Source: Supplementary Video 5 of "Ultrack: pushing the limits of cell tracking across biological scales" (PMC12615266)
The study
The authors develop software that segments and tracks cells or nuclei in 2D and 3D time-lapse recordings, and test it on many datasets. One optional step computes a movement vector field between adjacent frames (non-linear registration), which is applied to candidate segments before they are linked over time.

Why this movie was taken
It illustrates that registration step on a Cell Tracking Challenge dataset of the beetle Tribolium castaneum. Embryo nuclei are fluorescently labelled and imaged by light-sheet (selective plane illumination) microscopy; the roughly ellipsoidal surface is computationally unrolled into a flat map, which can distort shapes and movements. The file opens with a title card. In the frames seen, text is at left; the middle panel shows the nuclei (grey) with a colour overlay labelled 'flow orientation', with a colour wheel as key; the right panel, labelled 'advection', shows coloured streaks on black, apparently points carried along by the field. Other panels may appear in frames not seen. No clock or scale bar is visible; the frame interval is not stated.

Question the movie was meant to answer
How do nuclei move across the flattened embryo between frames, and how does using the estimated motion field affect their tracking?

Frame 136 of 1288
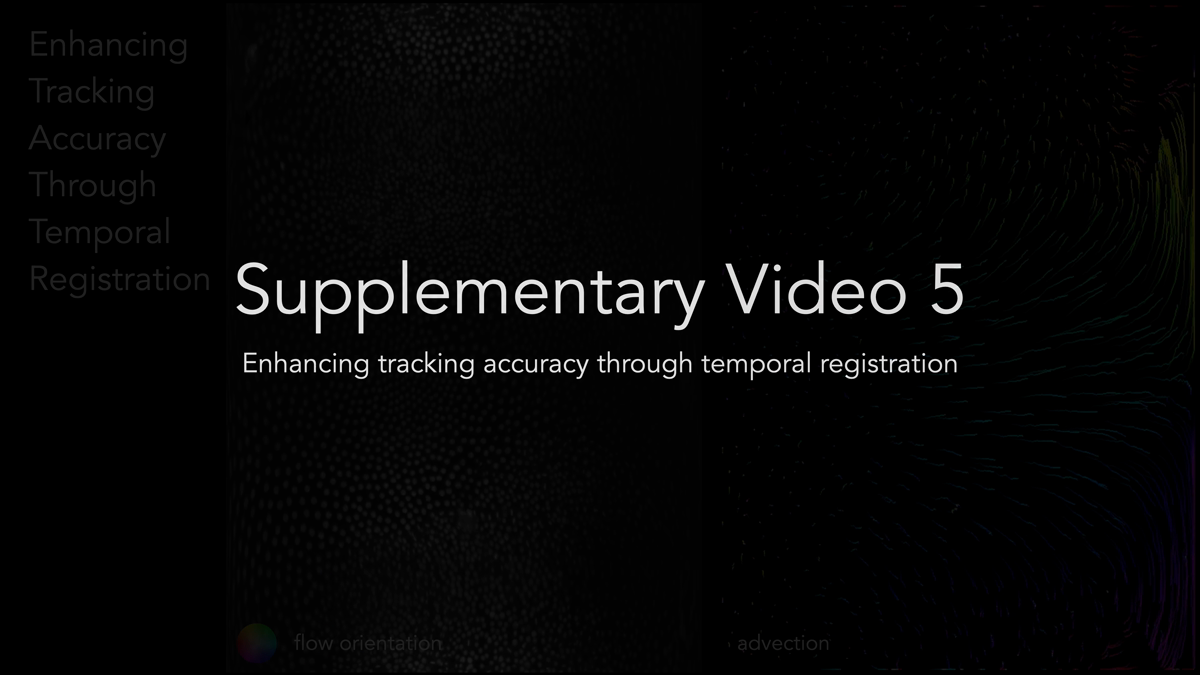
A Tribolium embryo begins as a single sheet of nuclei around the yolk, which becomes a cellular blastoderm. From other work, this sheet then splits into two populations: the serosa, an extraembryonic cover whose cells stop dividing, flatten and spread over the whole egg, and the germ rudiment, whose cells divide, condense and form the embryo (PMC6794076). As the rudiment condenses and folds inward, the serosa stretches around the posterior pole to enclose it. Because cells stay attached to their neighbours, nuclei are carried along in coordinated streams, and the registration step exploits this by estimating the local motion before linking each nucleus to its later self.

The embryo already has a continuous layer of many nuclei, faintly visible behind the fading title. Their spacing is uneven, with larger, well-separated nuclei grading into smaller, crowded ones, so the tissue is probably at or beyond the serosa–germ rudiment split, although unrolling could exaggerate the difference. The advection streaks are short over much of the map but long and curved toward one pole, probably the posterior. Long streaks need a history of movement, which no earlier view has shown, so they need not describe how this particular sheet is moving. A single frame cannot show the flow's direction or any tracking benefit.

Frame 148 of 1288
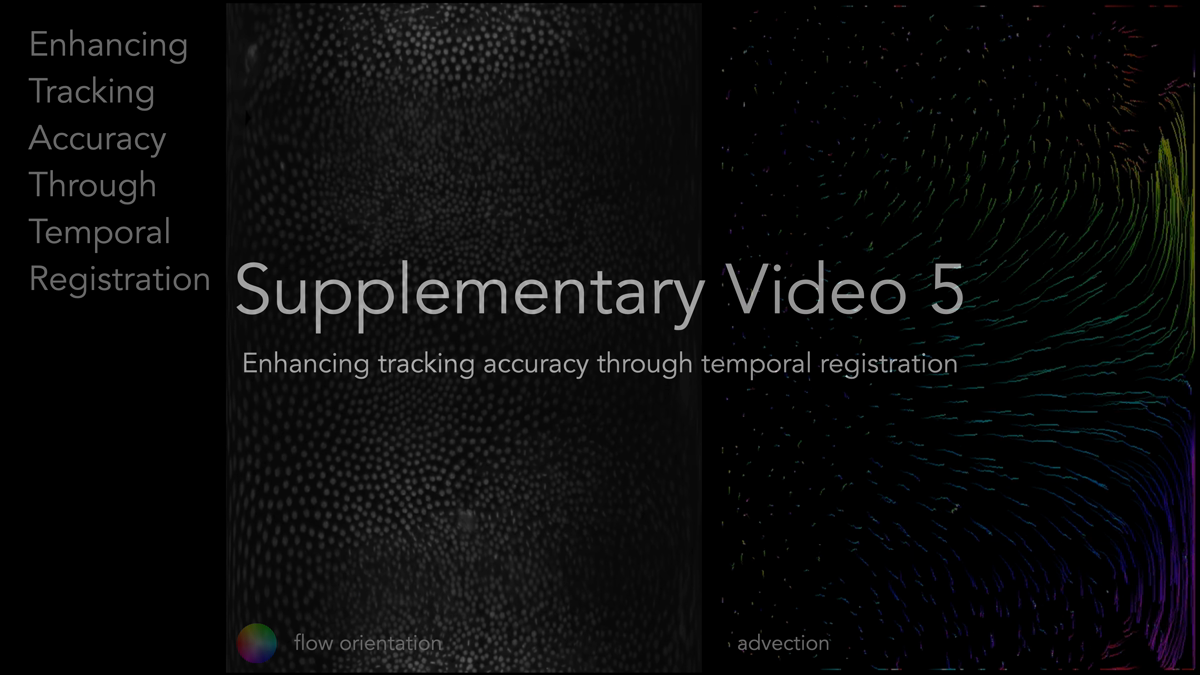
The nuclei are one unchanging view across this interval. They appear brighter only because the title is fading, so this is neither a rise in nuclear label nor a pause in tissue movement, and a held view cannot show whether cells are dividing or rearranging.

The clearer view strengthens the case for regional differences in the sheet: larger, well-spaced nuclei grade into crowded, smaller ones, consistent with serosa beside condensing germ rudiment, though nuclear size alone cannot identify them.

The streaks, wherever in the recording they were drawn, form two roughly mirror-image streams that bend around the fast pole on either side of an axial band, with opposed flow-orientation codes, and are short toward the other pole. Cells that made such paths either converged on that band and moved along it, or arrived along it and spread around the pole. Germ-rudiment condensation coupled to serosal stretching could probably produce such paired flow, but map distortion near the pole may exaggerate its speed and curvature.

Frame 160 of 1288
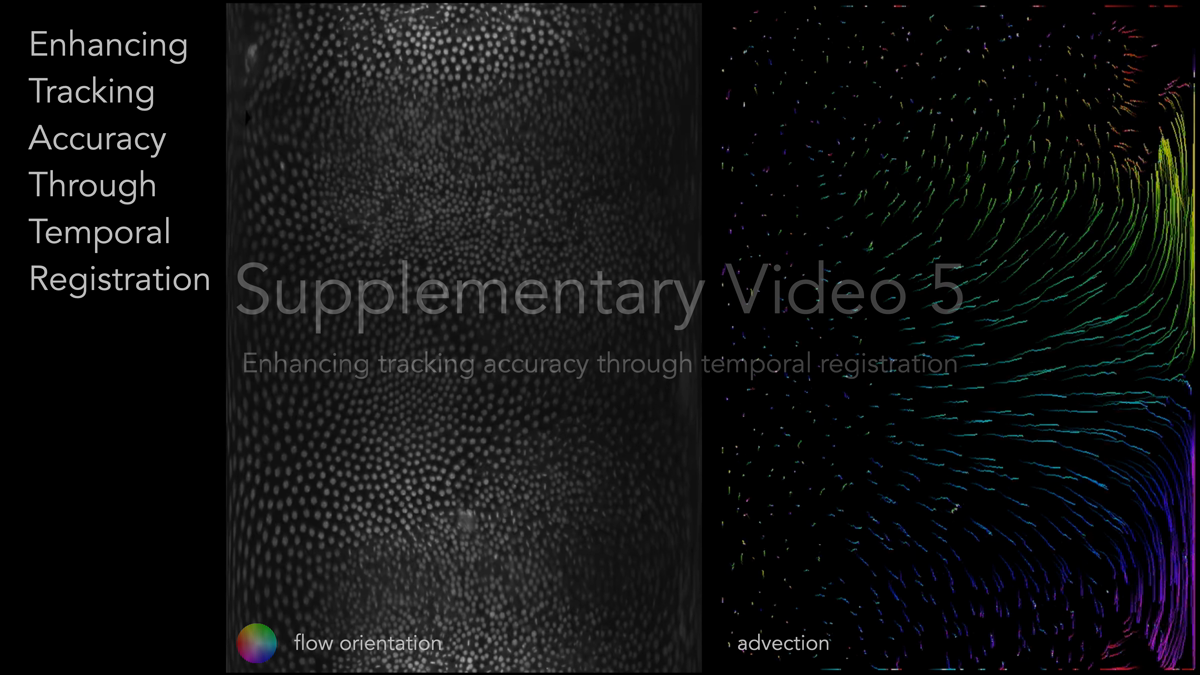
The embryo shows no development over this interval: every nucleus keeps its place, and the advection streaks neither lengthen nor shift even at the fast pole. Because the streaks are also fixed, this is one time point held while the title fades.

The unchanged pattern does separate two kinds of motion, at whatever stage the streaks were drawn. Toward the fast pole, neighbouring streaks share direction and change it gradually, as expected when attached cells are carried together in a cohesive sheet. Toward the slow pole, streaks are very short and neighbours carry mixed orientation codes, so nuclei there probably only jittered locally, or the estimate is mostly noise around near-zero motion. Motion-corrected linking should therefore matter most in streaming tissue, where a nucleus could travel far enough to be mistaken for its neighbour, but no tracking comparison is visible yet.

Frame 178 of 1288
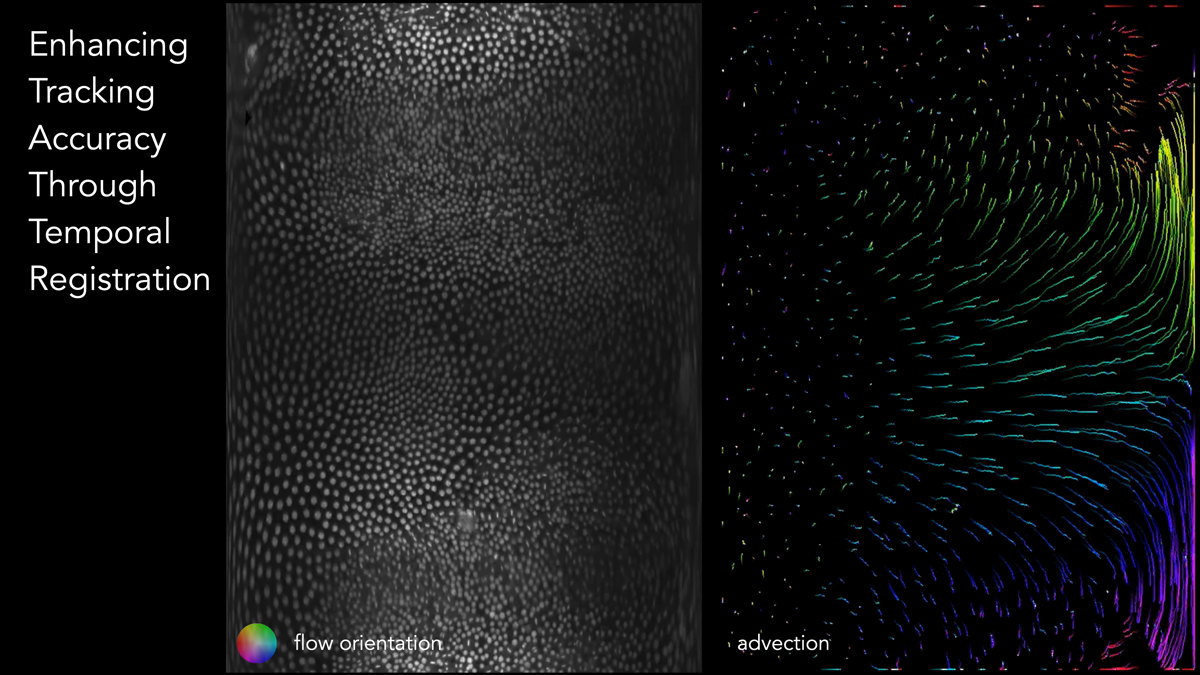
The embryo again shows no movement: nuclei keep their neighbours and the advection streaks keep their lengths, so this is still one held time point, now unobscured by the title.

The clear view shows how the sheet is patterned. An axial band of more widely spaced nuclei lies between two crowded flanks, and larger nuclei cap the slow pole. Spacing in the band is about the same near the fast pole as near the slow pole, so there is no sign yet of the stretching that streaming toward the fast pole should cause. The streaks therefore probably do not belong to this moment. A few small, very bright, bar-shaped nuclei at the edges of the crowded flanks look like cells in mitosis, which fits dividing germ rudiment beside non-dividing serosa, although tissue identities and pole remain guesses.

Nuclei beside the fast pole are dim and elongated around the circumference, the same direction as the longest streaks. Unrolling therefore probably exaggerates motion there, and dim nuclei make its estimate less certain.

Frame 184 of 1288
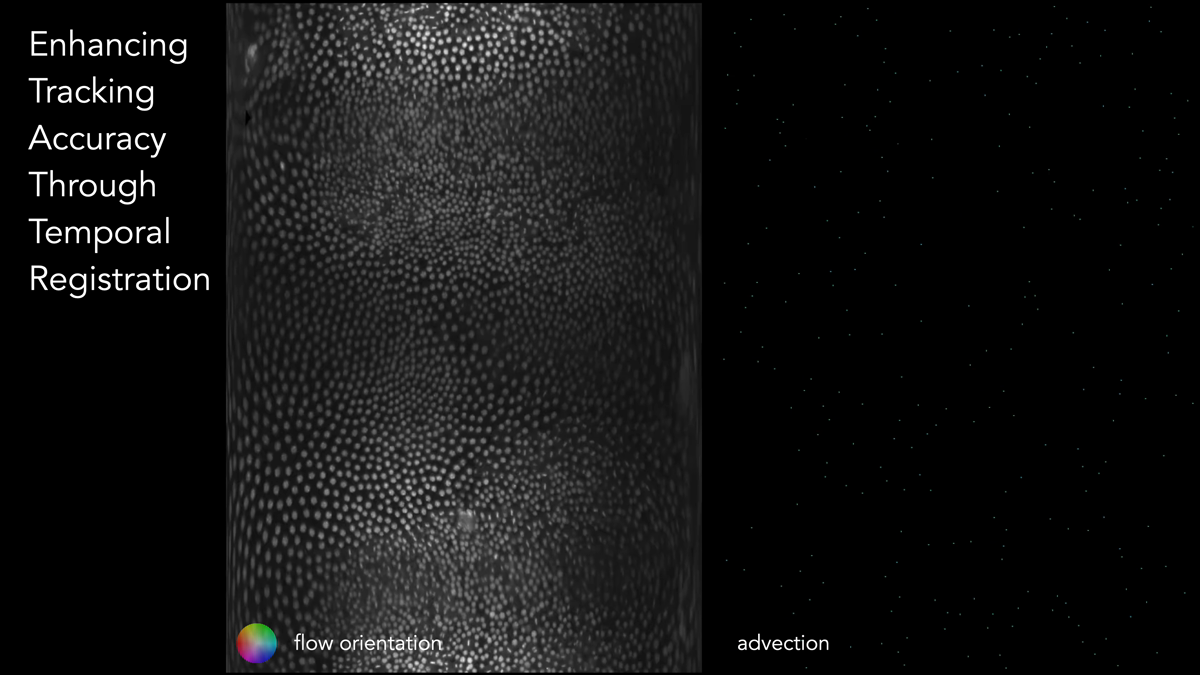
The embryo does not stop flowing here. The nuclei keep the same crowded flanks, the sparser axial band and the same neighbours, with no visible division or displacement, while every streak vanishes abruptly and is replaced by scattered points. Living tissue could not lose such broad, coordinated motion at once without any change in the sheet, so the advection display has been restarted from fresh tracer points, ready to follow the motion from this time point on.

The new points are sparse and spread across crowded and open tissue alike, so they are probably seeded independently of individual nuclei, and streak density should not be read as cell density. The earlier streaks were therefore paths accumulated over many time points of another part of the recording, not motion of the tissue in this held view. No trails have formed yet, so spreading around the fast pole still has to be tested.

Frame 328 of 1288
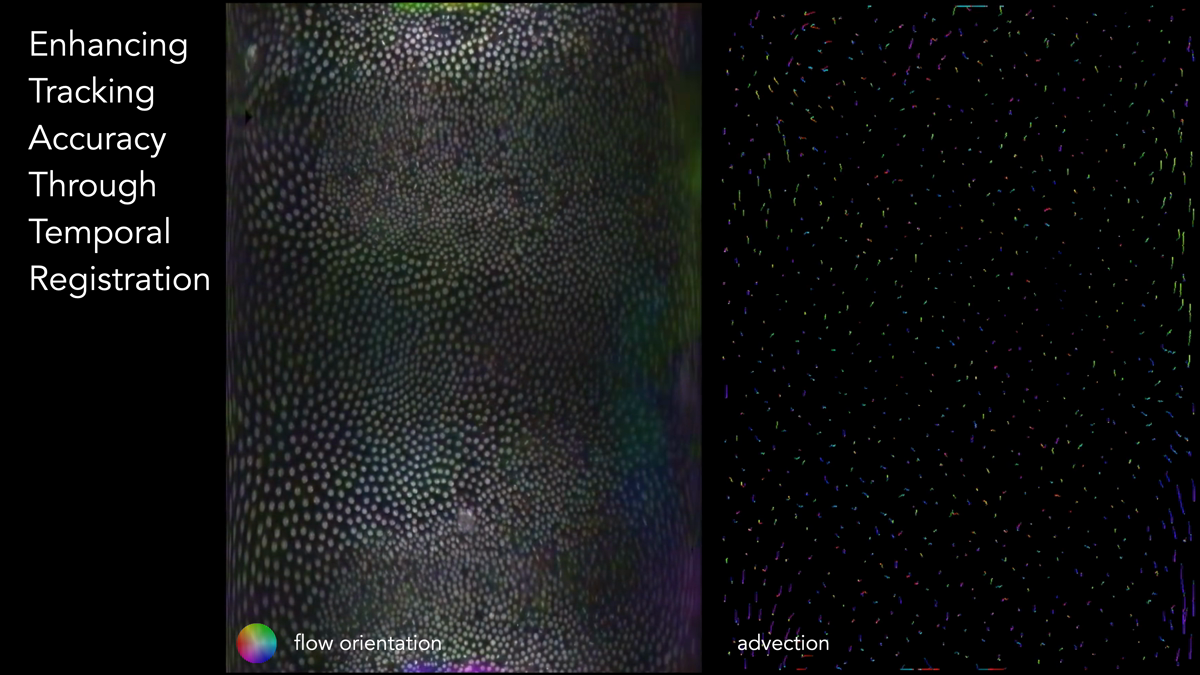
The embryo is moving now, and its sheet flows slowly and unevenly while the crowded tissue is still dividing. In the flanks, scattered small nuclei brighten into compact bars, hold that form for several time points and then separate into paired daughters. Bars are plentiful early along the crowded tissue's edge near the bright cluster, whereas I see none split among the larger, well-spaced nuclei. That fits dividing germ rudiment beside non-dividing serosa, a contrast known in *Tribolium* (PMC6794076). Most nuclei keep their neighbours and drift less than about a nuclear spacing. Over the flanks the motion codes are mixed and change from moment to moment, so nuclei there probably jitter, or the estimate is noisy.

Coherent motion appears first toward the slow pole, as two opposed circumferential flows that soon subside. At the fast pole, opposed streaks lengthen on either side of the axial band. Later, a broadening patch of tissue just inside that pole takes on a shared code that, read as direction, points poleward, and nuclei there do begin to advance, by roughly a tenth of their spacing per time point. This supports cells arriving axially and spreading around the pole. Serosal spreading with germ-rudiment condensation could probably drive it, but edge stretching still inflates the streaks.

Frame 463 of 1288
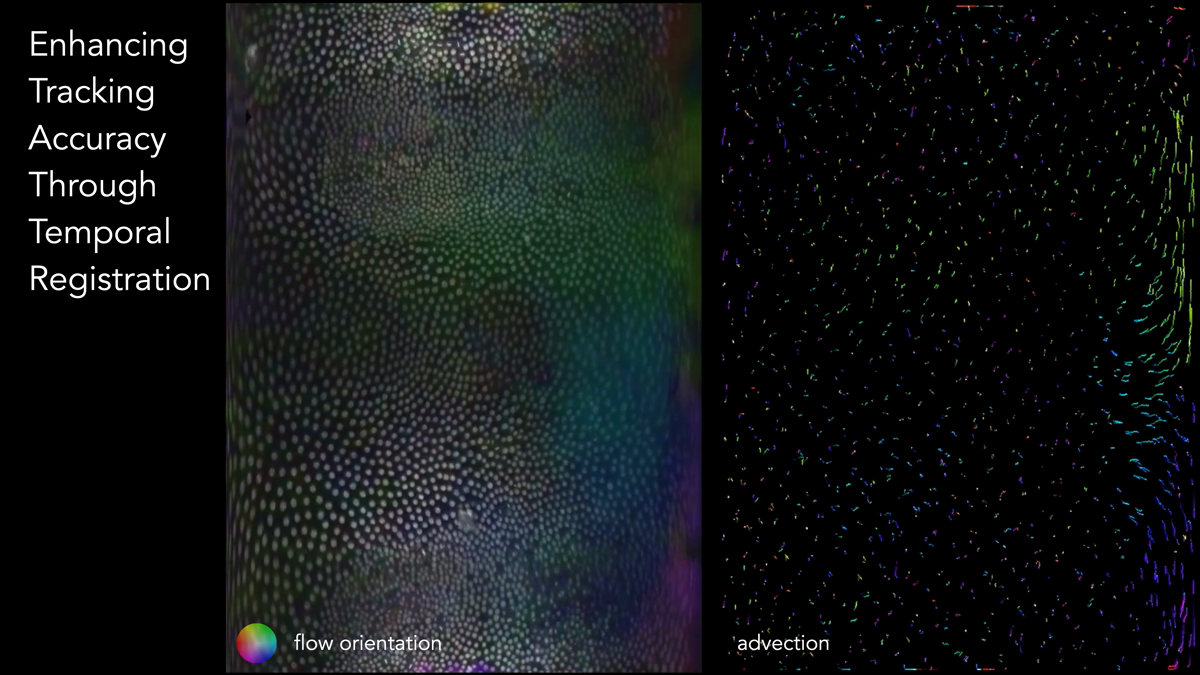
The embryo's flow is strengthening and recruiting tissue progressively farther from the fast pole. The shared poleward code spreads inward until it covers roughly the last third of the axial band. Tracers there draw out trails that turn to opposite sides near the pole, while those elsewhere stay short. Nuclei toward the slow pole barely move, so this is regional flow, not drift of the whole embryo.

Cells just inside the pole move first and those behind follow, with tissue beside the crowded flanks recruited slightly ahead of the midline at the same distance from the pole. Tension passing through attached neighbours would probably do this, although a widening region of active shape change would look similar. The axial trails also lengthen away from the circumferentially stretched edge, so unrolling alone cannot explain the stream. At the map's rim, far from the axis, some codes now point back from the pole, hinting that tissue crosses the pole onto the opposite side. That fits serosa being drawn over the posterior pole, but tissue identities remain unproven. I see no clear wave of division, and tracking benefit is still untested.

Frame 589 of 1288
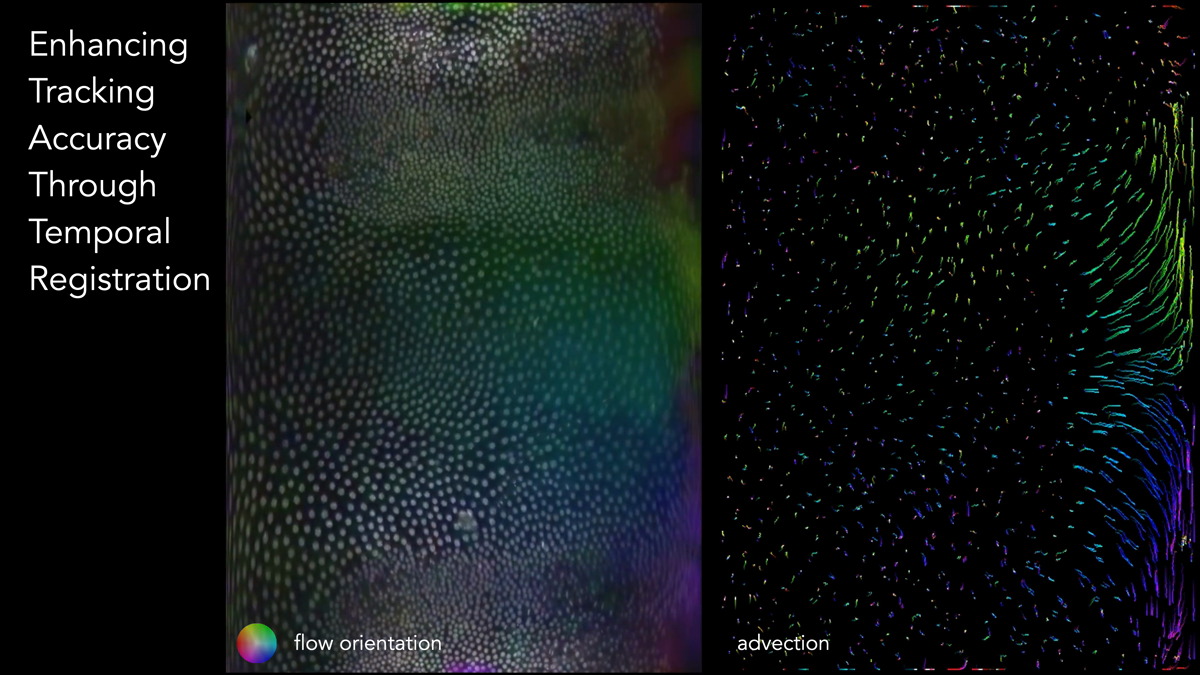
The embryo's posteriorward stream is becoming a spreading sheet. Coherent flow now reaches about halfway along the axial band and into the pole-side margins of the crowded flanks, and the midline, which lagged at first, catches up with the tissue beside it. Nuclei about two-thirds of the way to the pole reach roughly a quarter of their spacing per time point, while those near the slow pole barely move. Trails near the pole lengthen and fan to opposite sides.

The bright cluster stays fixed, yet nuclei beside it glide past by about a tenth of their spacing per time point. It is therefore not part of the moving sheet, and probably sits on the envelope or in the yolk.

Just inside the fast pole, nuclei are visibly farther apart than before. Fixed unrolling distortion cannot explain that change, so the sparse tissue is really advancing or thinning. Both probably contribute: sparser cells arrive from upstream, and cells ahead move faster and fan out, stretching the sheet between them. I see no wave of division replenishing it. This strengthens the case for serosal cells flattening as they are drawn over the posterior pole, although whether they pull or are pulled by the condensing rudiment is unresolved. Backward-pointing codes at the rim persist, supporting passage around the pole.

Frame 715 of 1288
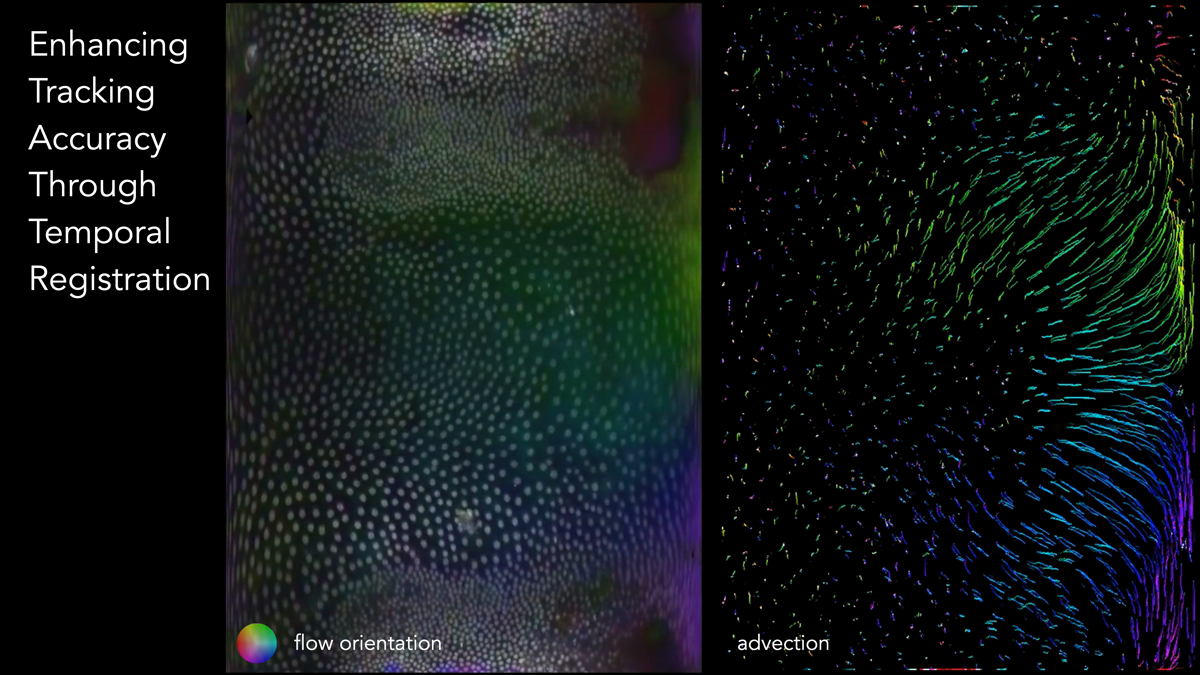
The embryo keeps drawing the sheet poleward in the pattern already set up, and somewhat more slowly. Nuclei along the midline advance at least as fast as those at the same distance from the pole on either side, then ease by about a quarter over the interval, while nuclei in the crowded flanks do not speed up. The trails nevertheless become long and aligned on both sides first and stay short along the upstream midline. The trails therefore lag behind the nuclei, and their broadening marks accumulated travel rather than newly recruited tissue.

A bright speck in the axial band shifts poleward by about two or three nuclear spacings, supporting that direction independently of the trails. Nuclei there are sparser still, with no visible division wave, consistent with serosa stretching.

Because the map is an unrolled surface, the two flanks probably join across its cut edges as one germ rudiment. Near the pole, within this tissue, a nuclei-poor patch has enlarged where codes point back from the pole. The rudiment's posterior may be folding inward, out of the mapped surface, while dorsal tissue rounds the pole, but signal loss could look similar.

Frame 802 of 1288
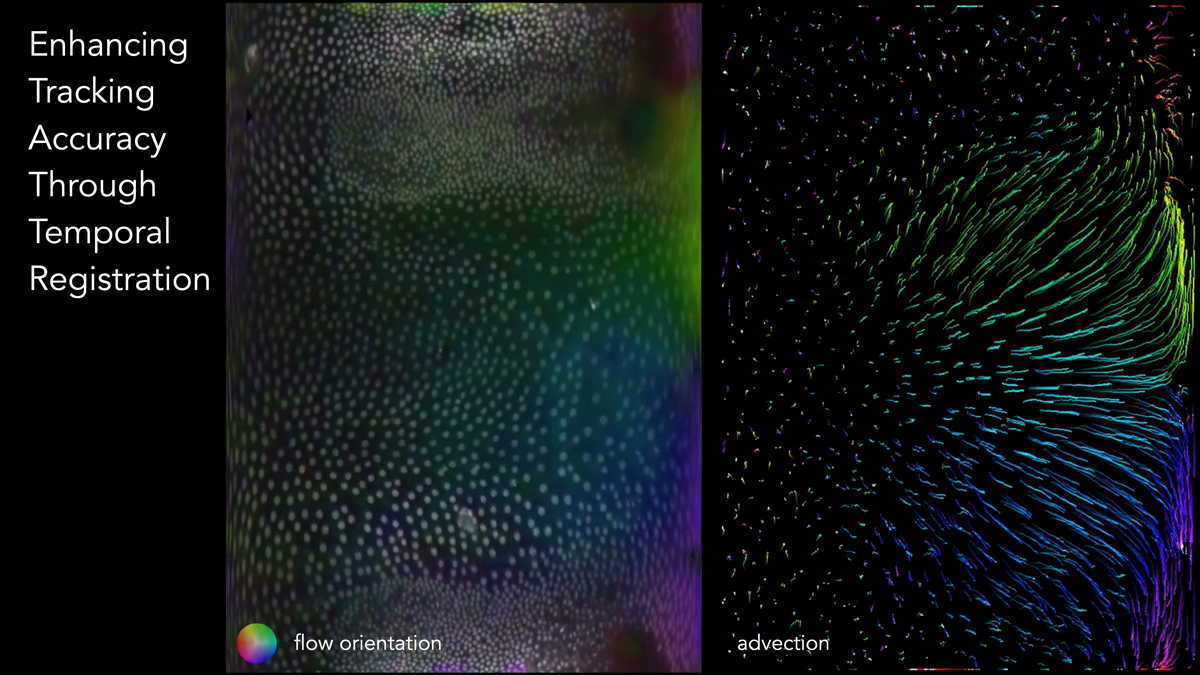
The embryo's poleward stream holds a nearly steady pace across the sparse tissue, then quickens slightly late in the interval. Axial tracers now draw long, parallel trails reaching about as far upstream as those on either side, while tissue nearer the slow pole still barely moves. The midline nuclei were already travelling with their flanks, so the trails have caught up with the flow rather than the midline with its neighbours. The bright speck advances steadily poleward by roughly one to one and a half nuclear spacings, so the sheet is gliding rather than moving in bursts.

The edge of the more visible crowded flank also becomes sharper and retreats slightly from the axis, leaving a wider expanse of sparse nuclei with no visible wave of division. That fits germ-rudiment condensation coupled to serosal stretching, though which drives which remains unresolved.

Motion codes in the nuclei-poor patch flip direction between moments, so they are probably unreliable there. The lengthening backward-coded trails at the nearby rim are better support for passage around the pole, although infolding remains unproven.

